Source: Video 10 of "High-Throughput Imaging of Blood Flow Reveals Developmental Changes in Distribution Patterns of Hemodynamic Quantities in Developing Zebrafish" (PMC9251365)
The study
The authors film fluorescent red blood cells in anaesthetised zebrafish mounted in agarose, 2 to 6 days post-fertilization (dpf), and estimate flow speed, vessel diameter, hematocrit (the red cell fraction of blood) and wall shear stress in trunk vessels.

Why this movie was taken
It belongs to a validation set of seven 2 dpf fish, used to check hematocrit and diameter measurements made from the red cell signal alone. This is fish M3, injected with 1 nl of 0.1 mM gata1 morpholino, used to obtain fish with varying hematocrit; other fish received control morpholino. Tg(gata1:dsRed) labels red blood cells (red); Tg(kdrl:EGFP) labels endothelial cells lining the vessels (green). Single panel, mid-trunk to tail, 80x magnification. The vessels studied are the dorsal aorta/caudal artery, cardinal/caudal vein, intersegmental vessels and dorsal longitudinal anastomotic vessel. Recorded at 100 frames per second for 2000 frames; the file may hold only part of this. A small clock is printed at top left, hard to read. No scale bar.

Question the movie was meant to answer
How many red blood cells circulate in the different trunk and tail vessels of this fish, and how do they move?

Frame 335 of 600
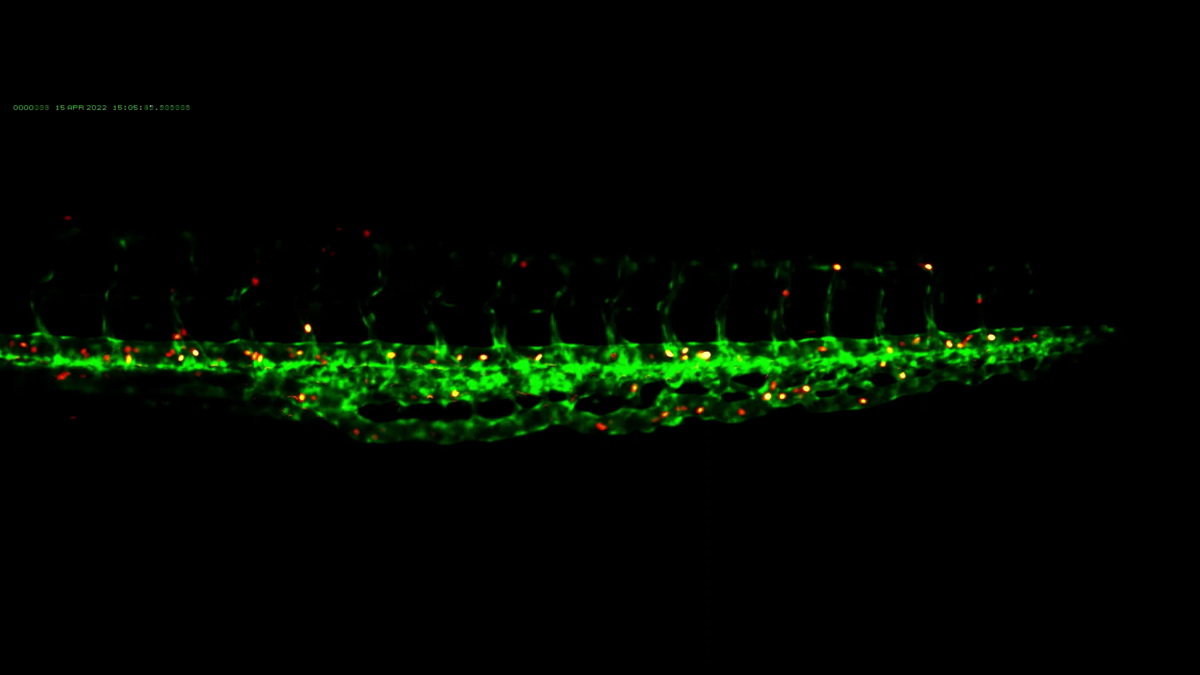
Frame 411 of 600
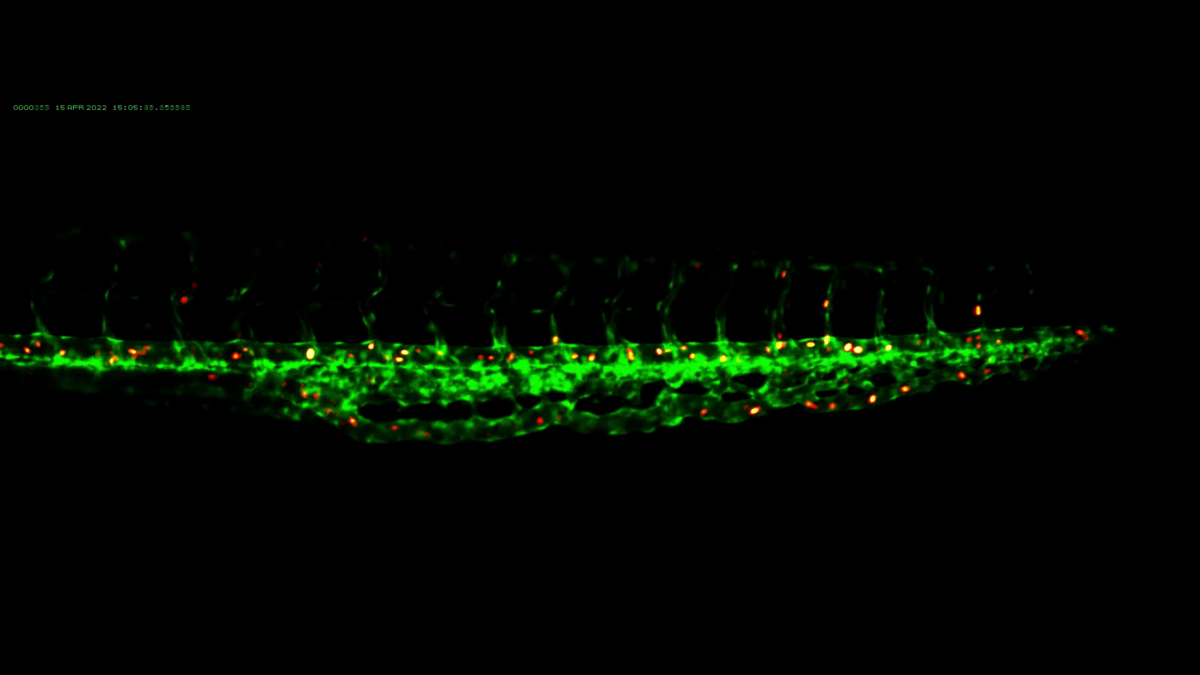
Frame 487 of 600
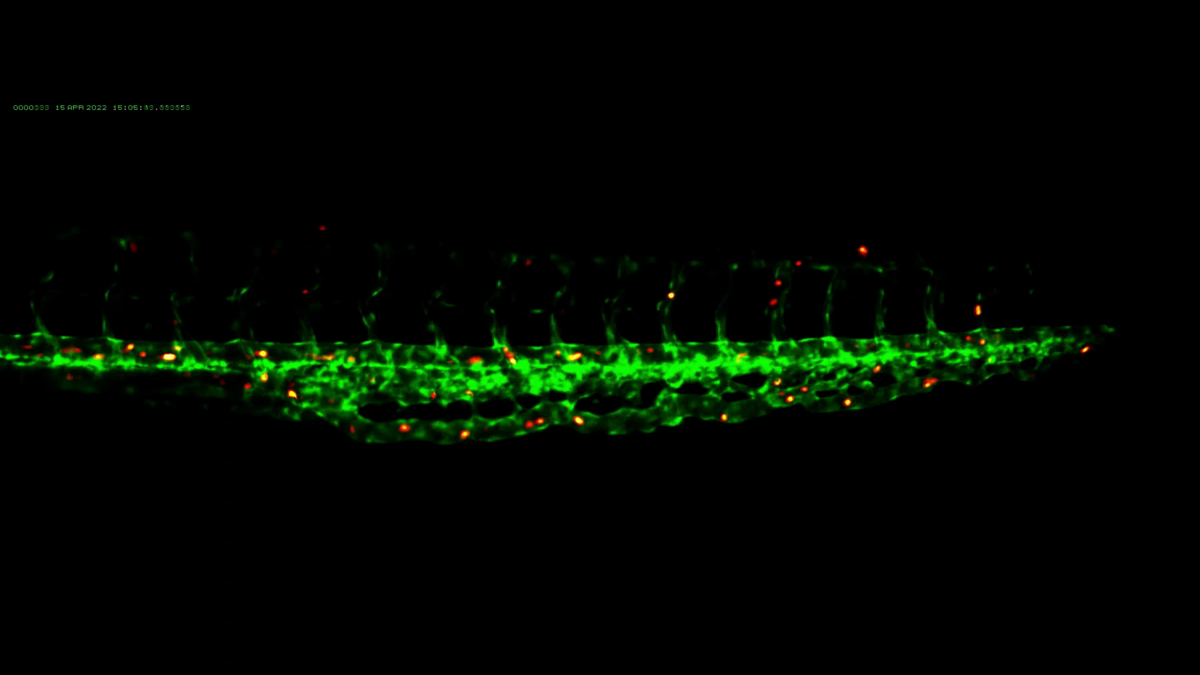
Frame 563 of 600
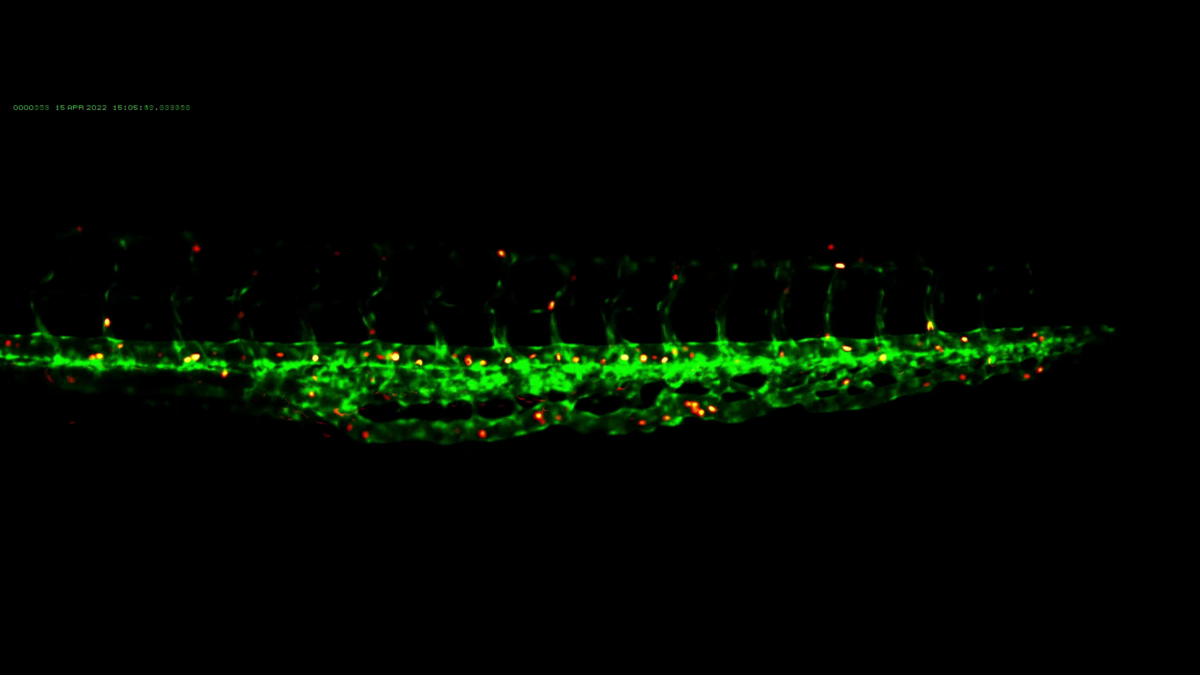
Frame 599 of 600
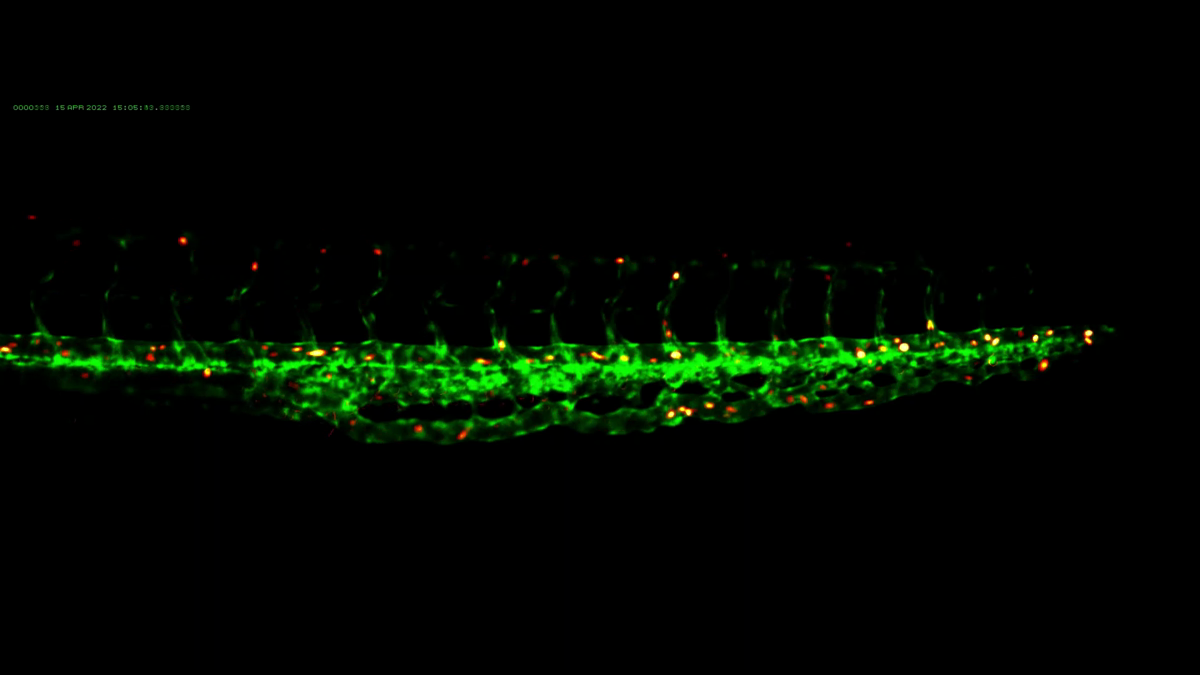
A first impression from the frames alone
One bright dsRed cell appears to creep or roll along the ventral vein wall while neighbours stream past. Seen: in the sampled frames from 428 to 599, a bright cell at the ventral wall occupies a smoothly advancing headward series of positions and covers about one intersegmental spacing in about 170 frames. Frames 563 and 564 allow a direct comparison: neighbouring cells in the same channel shift by about a cell length or more, while the wall cell hardly moves. Extrapolating back, the track may continue to about frame 308 and include the cell noted earlier as stalled and squeezed in a narrow plexus channel (259-335). The average pace looks fairly even. Inference: this could be adhesive rolling, a red cell in a near-wall low-flow layer, or a different gata1-positive cell such as a progenitor interacting with plexus endothelium. The caudal plexus is a known haematopoietic niche at this age, but dsRed alone cannot tell these cell types apart. The notes treated the plexus as a freely flowing return path and did not follow a slow wall-associated cell.

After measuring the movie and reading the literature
A lone blood cell creeps along tail vein
In two of four zebrafish with lowered blood-cell counts (one cell in each), a fluorescent blood-lineage cell crept along the main tail vein wall for 12 to 20 seconds while cells in the same lane passed about 20 to 40 times faster; why it creeps was not tested.

Blood cells returning through the zebrafish tail vein normally race past. In fish M3 one does not: a kymograph along the ventral channel shows a single shallow line crossed by many steep ones. The same cell is found in every frame from 242 to 600, moving headward from x=844 to 687. In the preceding stills a cell arrives with the stream, stops at about frame 230, hops and then creeps, although this short join was made by eye. The first reader's start (308) was late and the "even" pace is not: it ranges from 0.10 to 0.64 px/frame and carries the heartbeat.

Is this just slow fluid at a wall? Other M3 cells within 5 px of the lower edge move at a median of 14.8 px/frame, 0 of 26 links below 2, against 0.33-0.68 for this cell. A lane-matched test gives 12.1 against 0.38 in M3 and 9.5 against 0.38 in morphant M1, where a second cell creeps along the same wall for all 600 frames. A few lane links (5-8%) were slow, and depth is unresolved, so a hidden pocket is not fully excluded. Capture and adhesion is the best inference; rotation, adhesion molecules and cell type were not and cannot be tested here.

The ventral-wall event was seen in 2 of 4 morphants and 0 of 2 controls. That is no basis for blaming gata1 knockdown. Pasting the M3 cell into control C1 shows it would have been visible there, but C2 was not tested so, and M4 has very few cells. Moreover, controls do contain slow cells in side channels. Most have slow neighbours (medians 1.1-3.4 px/frame), as sluggish flow predicts; one short track in C2 had faster neighbours (5.6, n=14) and counts against specificity. The M3 roller is the size of ordinary red cells. Two further slow cells in M3's cardinal vein remain unexplained, for lack of neighbours.

The source paper does not mention rolling or adhesion. Figure S4 shows stills and hematocrit, and Figure S7 an M3 vein profile from a maximum projection, which cannot show a slow cell. A 2016 modelling paper, opened, already describes a red cell attaching to the caudal plexus wall and rolling at 32 hpf over 40 ms. What is left as new is duration, the seen onset, the comparison with neighbours, and a second fish: a new case of a known kind.

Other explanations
1. Different fast cells at the wall when sampled: excluded by the frame-by-frame track in M3 and by the continuous line in M1 (<1%).
2. Near-wall low-flow layer or local pocket: against it, cells 0-5 px from the edge have 0 of 26 links below 2 px/frame and lane neighbours in M1 have median 9.5; for it, the wall in depth is unresolved (~10%). The same explanation does fit most slow cells in control side channels, whose neighbours have medians 1.1-3.4 px/frame.
3. Non-erythroid or fate-switched gata1-positive cell: 2/4 morphants against 0/2 controls in the ventral channel; ordinary size speaks against it (~20-25%; compatible with adhesion).
4. Mechanical drag on ridges or septa: fits pauses and hops, less well 12-20 s along a wide channel (~12%).
5. Self-powered crawling: too fast and heart-modulated (established knowledge) (<2%).
6. Drift or repeated frames: no zero-change frame pairs in M3, and fixed vertical lines in the kymograph stay put (<1%).

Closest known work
PMC5054008 (opened): caudal vein plexus at 32 hpf; one red cell "exhibits the attachment of the RBC to the vascular wall and its subsequent rolling", compared over 40 ms with a simulation. Same: a red cell attaching and rolling in this vessel bed. New here: 2 dpf gata1 morphants, 12-20 s and 155-240 px, onset seen in one of two cells, speed compared with lane neighbours, second fish.
PMC8594921 (opened by search words only): smarca5-mutant red cells clot in the caudal plexus (abstract); no rolling passage returned.
PMC10706262 and PMC5745445: search openings only, not opened; caudal plexus pillars, and Fer kinase blood phenotypes.
Galloway 2005 (gata1 loss and myeloid fate) and Iida 2010 (release of adherent erythroblasts): from memory, unverified leads.

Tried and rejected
Fast cells mistaken for one slow cell: rejected. Wall-layer speed as full explanation: disfavoured. Special cell size: not found. Crowding hiding a roller in C1: rejected by pasting one in. Morphant-only slow cells: rejected in that broad form, because C1 and C2 have long slow tracks in side channels (C1 frames 265-600, 0.18 px/frame, neighbours 1.4; C1 248-420, 0.22, neighbours 3.4; C2 372-489, 0.30, neighbours 1.1) and one short C2 case with faster neighbours (5.6). C2 crops were too crowded to judge by eye. Clock digits unreadable. M5 (Video 12) not opened because the five-movie limit was reached.

